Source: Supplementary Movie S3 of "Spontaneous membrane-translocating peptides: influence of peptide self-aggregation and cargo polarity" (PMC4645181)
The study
The authors take a short peptide, TM9 (PLIYLRLLR-G-C), attach a small fluorescent dye as cargo, add it to live cultured cells, and use confocal imaging and physico-chemical assays to ask whether and how it enters them.

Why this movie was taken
It is a control on the role of glycosaminoglycans (GAGs), sugar chains that coat the cell surface. The cells are CHO-K1 (Chinese hamster ovary) treated with chondroitinase ABC (0.2 U/ml, 4 h) to cut off GAGs. TM9 carrying ATTO 425 was added at 10 µM in serum-free medium and filmed live without washing it out. Single greyscale confocal channel (405 nm excitation, 450–550 nm emission): brightness reports ATTO 425, which fluoresces more strongly in apolar, lipid-rich surroundings than in water. The methods also describe a fluorescein-lectin GAG label; whether it is present here is not stated. One panel; no clock or scale bar is printed, and the frame interval is not given.

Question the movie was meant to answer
After GAG removal, does the peptide signal change in and around the cells, and if so where, when and in how many cells?

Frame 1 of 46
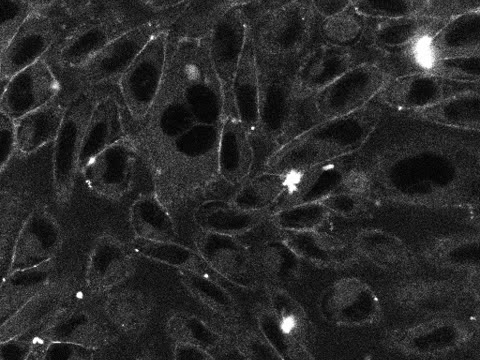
These are CHO-K1 fibroblast-like epithelial cells packed into a nearly continuous sheet, each enclosed by a lipid bilayer that normally carries a coat of negatively charged GAG chains on its proteins. Those chains can gather cationic peptides and, for many cell-penetrating peptides, promote uptake. TM9 could use them through its two arginines, while its leucine-rich stretch could insert directly into lipid. Chondroitinase ABC cuts chondroitin and dermatan sulfate but largely spares heparan sulfate, so the coat is probably thinned rather than removed. The experiment asks whether TM9 still binds and enters.

At this point the cells look intact and largely unfilled. Thin, uneven signal follows the plasma membranes, strongest at some cell-cell contacts, as expected if ATTO 425 brightens in lipid; residual lectin label could contribute. The cytoplasm is dim, possibly from autofluorescence or a little peptide, and the nuclei are darker still, including the clustered nuclei or lobes of one large cell, so no nuclear accumulation is evident. Scattered intense clumps on or between cells are probably peptide aggregates or debris with bound dye. Because the time since peptide addition is unknown, this is a starting reference, not a proven pre-uptake state.

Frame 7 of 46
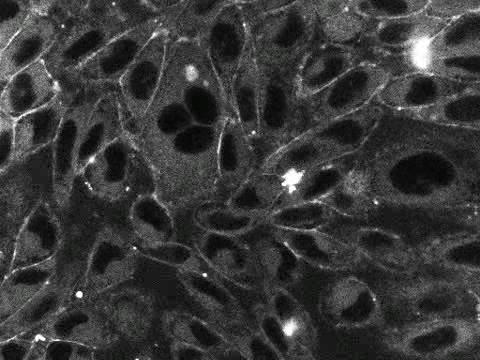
TM9 is probably beginning to load the cells despite chondroitinase treatment: the cytoplasm of many cells brightens gradually and without a sudden jump, while most nuclei and the dark areas between cells stay low. That contrast argues against a simple rise in detector signal. The change is uneven. A pair of neighbouring cells at the left edge of the sheet gains most, in both the cytoplasm and their shared membranes, whereas the large multinucleate cell gains less.

The new signal is mostly diffuse and fills the cytoplasm beside the nuclei, with no obvious wave of new vesicles. This fits peptide crossing the plasma membrane and binding internal membranes such as the ER, where ATTO 425 would brighten, though small endosomes could go unresolved. One of the brightening cells shows a faint spot within its nucleus, too weak to call nuclear entry. Slight changes in nuclear outlines suggest a small focus shift, which may contribute locally. Without an untreated comparison, this does not show whether GAG loss altered the rate.

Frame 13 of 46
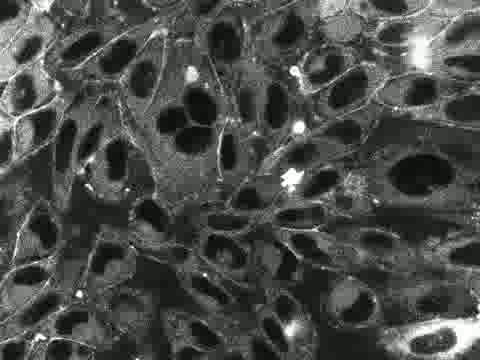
TM9 loading now becomes strongly cell-selective. One cell in the bottom right corner, only slightly brighter than its neighbours before, fills progressively over several frames until much of its cytoplasm is near saturation, while its nucleus stays much darker with faint internal texture. Adjacent cells gain far less, so its own membrane has probably become unusually permeable, letting peptide reach abundant internal membranes where ATTO 425 brightens. Efficient translocation or early membrane damage could both do this. The cell keeps its shape, but that does not prove it is healthy.

A second cell, cut by the top edge right of centre, follows: its cytoplasm more than doubles. Cells at the upper left edge also load steadily, extending the earlier pair into a small group, and most other cells brighten modestly.

Two compact bright structures appear right of the multinucleate cell, and they differ. One arrives within a single frame and is probably a settling aggregate. The other grows from a row of bright spots on a cell's border into a round body with a slightly darker centre by the latest frame, so it is probably a small bleb of peptide-loaded membrane, an early sign of local membrane stress. Heavy compression makes fine vesicles unreadable, so endocytosis remains possible. Chondroitinase treatment has not prevented the signal rise.

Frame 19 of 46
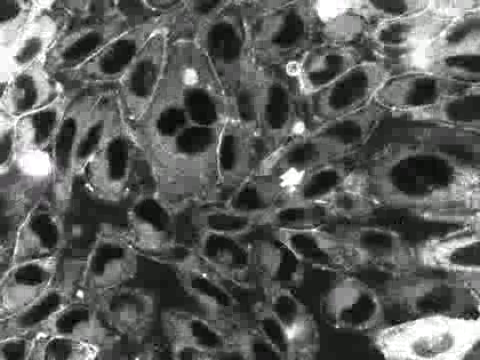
TM9 entry is now extreme in a few cells while the sheet loads slowly. The strongly filled cell at the bottom right saturates throughout its cytoplasm, and its nucleus rises from dark to mid-grey with brighter internal spots. The peptide is small enough to pass nuclear pores, so it has probably reached the nucleoplasm and perhaps nucleoli, although out-of-focus cytoplasmic light may add to this. Such flooding favours a badly permeabilised membrane over endocytosis, but death is not shown.

More cells join. The top-edge cell right of centre saturates within about four frames, the upper-left group approaches saturation, and a slender right-edge cell brightens around its nucleus. The cell with the large single nucleus brightens mainly on the side facing the right edge, where the signal more than doubles, while its far side barely changes; peptide probably enters it locally, unless a neighbour overlaps it there. In the latest frame a patch of a cell at the bottom left edge turns bright. Elsewhere, including the multinucleate cell, cytoplasm gains modestly and nuclei stay dark, so most visible peptide is probably held on cytoplasmic membranes.

The round body at a cell border widens by about a third into a clear ring. A growing, hollow membrane fits a bleb inflating away from the cell cortex better than an aggregate. By contrast, a large blurred mass lands abruptly at the left edge and stays, more like settling aggregate or debris.

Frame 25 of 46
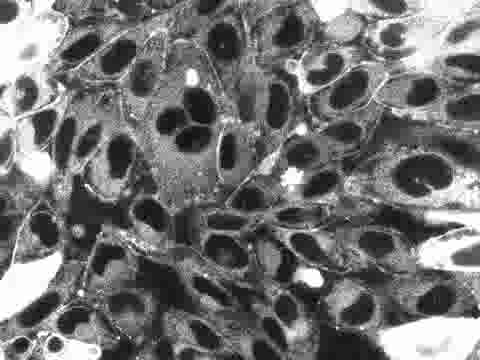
A second mode of TM9 entry now stands out: abrupt flooding of single cells, three of them near the lower left corner. A cell cut by the bottom edge turns white at frames 19–20. One frame later a cell at the lower left edge, only slightly bright before, brightens through its cytoplasm while its nucleus is still dark; the nucleus turns grey one frame later and is nearly lost in saturation by the next. Around frames 24–25 a third cell at the bottom edge follows. The cytoplasm-then-nucleus order fits a sudden failure of the plasma membrane barrier, with peptide binding internal membranes and then passing nuclear pores. Cells touching these stay dim, so each failure is local to one cell, perhaps when bound peptide passes a threshold.

In the two bottom-edge cells the nucleus shrinks into a small round body, to little more than half its former width, as the cytoplasm whitens, and starts to turn grey. Such nuclear shrinkage suggests injury, though death is not shown.

The bottom-right cell's nucleus largely disappears into saturation, strengthening the case for nuclear entry, and the slender right-edge cell floods. In the large-nucleus cell the signal keeps spreading from the side facing the right edge, now near saturation, toward the far side, which brightens gradually and looks granular, perhaps from labelled organelles or endosomes. Most other nuclei remain dark. A compact mass appearing abruptly below the sheet's centre is probably settled aggregate.

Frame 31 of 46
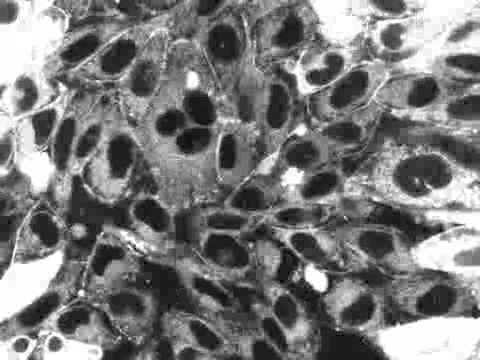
TM9 now moves deeper into cells it had already flooded rather than flooding many new ones. In the slender right-edge cell, the nucleus climbs steadily from dark to mid-grey while the cytoplasm stays saturated. In the two bottom-edge cells at the left, the shrunken round nuclei also turn greyer. The last grey traces of the nuclei disappear into saturation in the bottom-right cell and in part of the upper-left group. Probably the peptide first occupies cytoplasmic membranes, then equilibrates through nuclear pores.

At the top edge, a rounded grey body beside a flooded cell turns white within about two frames. It has been brighter than the nuclei since the start and has loaded gradually, so it is more likely a rounded cell or a large bleb than a nucleus; its final jump shows that a barrier can still fail suddenly after slow loading.

The large-nucleus cell follows the slower route: its granular cytoplasm brightens further on the far side, yet its nucleus stays dark, with bright signal only around an indentation or fold. The multinucleate cell and most of the sheet change little and keep dark nuclei, so susceptibility still differs sharply between cells under the same treatment. The compact mass below the centre shifts slightly, supporting a loosely attached aggregate.

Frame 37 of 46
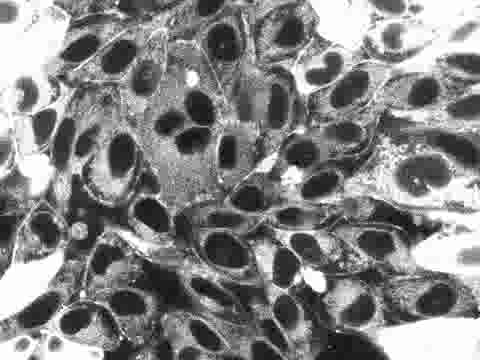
TM9 now enters one more cell strongly, beside the compact mass below the sheet's centre. From about frame 32 its cytoplasm brightens step by step and nearly doubles, approaching saturation, while its nucleus stays dark and looks rounder. This is slower than the single-frame floods at the lower left, so its membrane probably leaks more gently. The mass next to it may act as a local peptide reservoir, but the movie does not test that.

The large-nucleus cell also loads further: much of its cytoplasm nears saturation and bright granules crowd beside the nucleus. The nucleus stays much darker, only slightly greyer than before, so most visible peptide is probably still held on cytoplasmic membranes or in labelled organelles. Endosomes could contribute, but nothing here identifies the granules.

In cells already flooded, the late step continues. The small round nuclei of the two bottom-edge cells at the left pale further. The slender right-edge cell's nucleus is only slightly lighter, still mid-grey, and an indented nucleus near the top right turns a little greyer as its surroundings whiten.

The multinucleate cell and most of the sheet gain modestly and keep dark nuclei. Outlines sharpen everywhere in the latest frame, a compression refresh rather than new membrane binding. Uptake therefore persists despite chondroitinase treatment, but remains very unequal between cells.

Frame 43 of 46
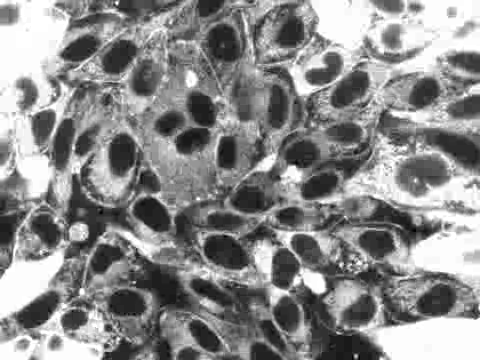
One more cell gives way abruptly, and TM9 reaches further into the large-nucleus cell. At the lower left, beside already flooded cells, a rounded cell loses its smooth outline and dark inner compartment around frame 40. Bright granular material then occupies that side, while its nucleus rounds up and loses roughly a third of its area but stays mostly dark. This repeats the nuclear shrinkage of the bottom-edge cells that flooded earlier, and fits local membrane failure or collapse of a swollen bleb or vacuole, with newly exposed membranes binding peptide; injury is likely, death unproven. A cell below the multinucleate cell also loses part of its outer contour one frame later and gains speckles along its lower border, but compression makes this less certain.

The large-nucleus cell's nucleus rises gradually to about a third of the saturated level, clearly above the multinucleate cell's nuclei, so its earlier nuclear exclusion is weakening, probably through peptide entry via nuclear pores, though out-of-focus cytoplasmic light could contribute. The slender right-edge cell's nucleus now turns pale, though it can still be told from the saturated cytoplasm. The cell beside the compact mass continues toward saturation with a dark nucleus. The multinucleate cell and most others keep dark nuclei, so a cell's own state probably still governs how far TM9 penetrates after chondroitinase treatment.

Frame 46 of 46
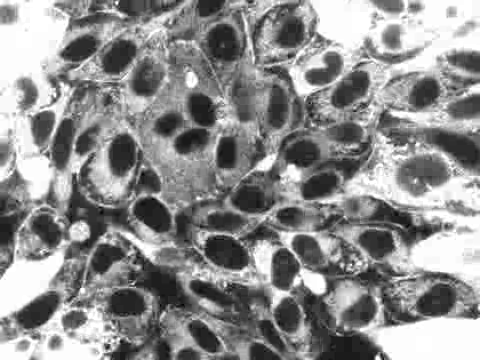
The movie ends with TM9 still entering damaged cells, while most of the sheet holds steady. In the lower-left cell that collapsed around frame 40, the nucleus gradually brightens from dark to dark grey amid bright granules, reaching the level of the large-nucleus cell's nucleus within a few frames. Nuclear filling after cytoplasmic loading repeats the earlier order and strengthens the case for a lost plasma membrane barrier, though scattered cytoplasmic light could add to it. A nearby cell at the bottom, below the centre, loses some of its smooth rim and gains specks, perhaps early membrane injury, but compression makes this uncertain.

The large-nucleus cell's own nucleus hardly changes now, the slender right-edge cell's nucleus pales a little more, and the multinucleate cell and most others keep dark nuclei.

After chondroitinase treatment, then, TM9 signal still rises in many cells: modestly in most cytoplasm, to saturation with nuclear filling in a minority. The cut chains are therefore probably not essential for entry. Residual heparan sulfate could still help, and without untreated cells any change in rate remains unknown.

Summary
TM9 is a cationic, leucine-rich peptide that could bind surface sugars or insert directly into lipid. ATTO 425 brightens in apolar surroundings, so the signal reports mainly membrane-associated peptide. No time scale is given, so times are frame numbers.

At frame 1 the CHO-K1 cells show thin membrane signal, dim cytoplasm and dark nuclei. By frames 7–13 most cytoplasm brightens modestly, while an upper-left group, one bottom-right cell and one top-edge cell load strongly. Between frames 19 and 25 three cells near the lower left corner flood within a few frames each; where the order can be read, cytoplasm fills before the nucleus, and two of the nuclei shrink into small round bodies. From frames 25 to 37 peptide probably reaches nuclei of already flooded cells, and a cell below the centre loads strongly from frame 32. A large-nucleus cell fills from one side to the other, with bright granules; its nucleus reaches about a third of the saturated level by frames 43–46. Around frame 40 a lower-left cell loses its rounded outline, fills with granules, and its nucleus shrinks. Most cells, including the multinucleate one, end with brighter cytoplasm but comparatively dark nuclei. Gradual loading and abrupt barrier failure probably operate side by side.

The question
Yes, the signal changes after chondroitinase treatment. Cytoplasm brightens modestly in most visible cells (frames 1, 13, 25, 46). A minority, clustered mainly near the field's edges, approach or reach saturation from frame 13 onward, with nuclear filling in several (frames 19–46); the near-saturated share of the field grows from under 1% at frame 13 to 8% at frame 25 and 15% at frame 46, settled deposits included. Membrane signal also rises at some contacts, while dark areas between cells persist and compact deposits appear.

The movie answers the descriptive question clearly but the role of GAGs only partly. The cleaved chains are probably not essential for entry. Enzyme efficacy is not shown, heparan sulfate probably remains, and this movie contains no untreated cells, so any change in rate or extent is unknown. Heparan sulfate matters here: for another peptide, chondroitinase ABC barely changed uptake in Beas-2B cells, yet heparinases roughly halved it [PMC3587609]. The paper's Movie S1, whose treatment is not given here, also shows cells filling one by one, so cell-by-cell loading is not peculiar to this movie. Saturation and compression prevent quantification of peptide amount.

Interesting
1. Neighbouring cells under the same treatment differ sharply: some flood while others keep dark nuclei (frames 13–46). Membrane composition, cell-cycle state or prior injury could set a threshold. The difference is clear; its cause is not. Adding a membrane-impermeant dye and a cell-cycle reporter, across several doses, would test this.

2. The large-nucleus cell brightens first on the side facing the right edge (frames 17–21), then across to the far side and becomes granular, before its nucleus brightens (frames 25–46). Peptide might enter at a local leak and spread along internal membranes, or gather in endosomes or other organelles and leak out later; an overlapping neighbour could mimic the first step. Confidence in the order is moderate, in the mechanism low. Organelle markers, uptake at 4 °C and endocytosis inhibitors would separate these.

3. Some nuclei shrink. The multinucleate cell's three nuclei, touching at frame 1, lose about a third of their joint area and draw apart by frame 46 although its cytoplasm never floods, and the large nucleus shrinks similarly from frame 13. Several neighbouring nuclei keep their size, which argues against focus drift of the whole field, though local flattening or rounding of a cell could contribute. This could reflect osmotic or cytoskeletal stress preceding injury; confidence in the shrinkage is moderate, in its cause low. Z-stacks with a nuclear stain, with and without peptide, would decide.

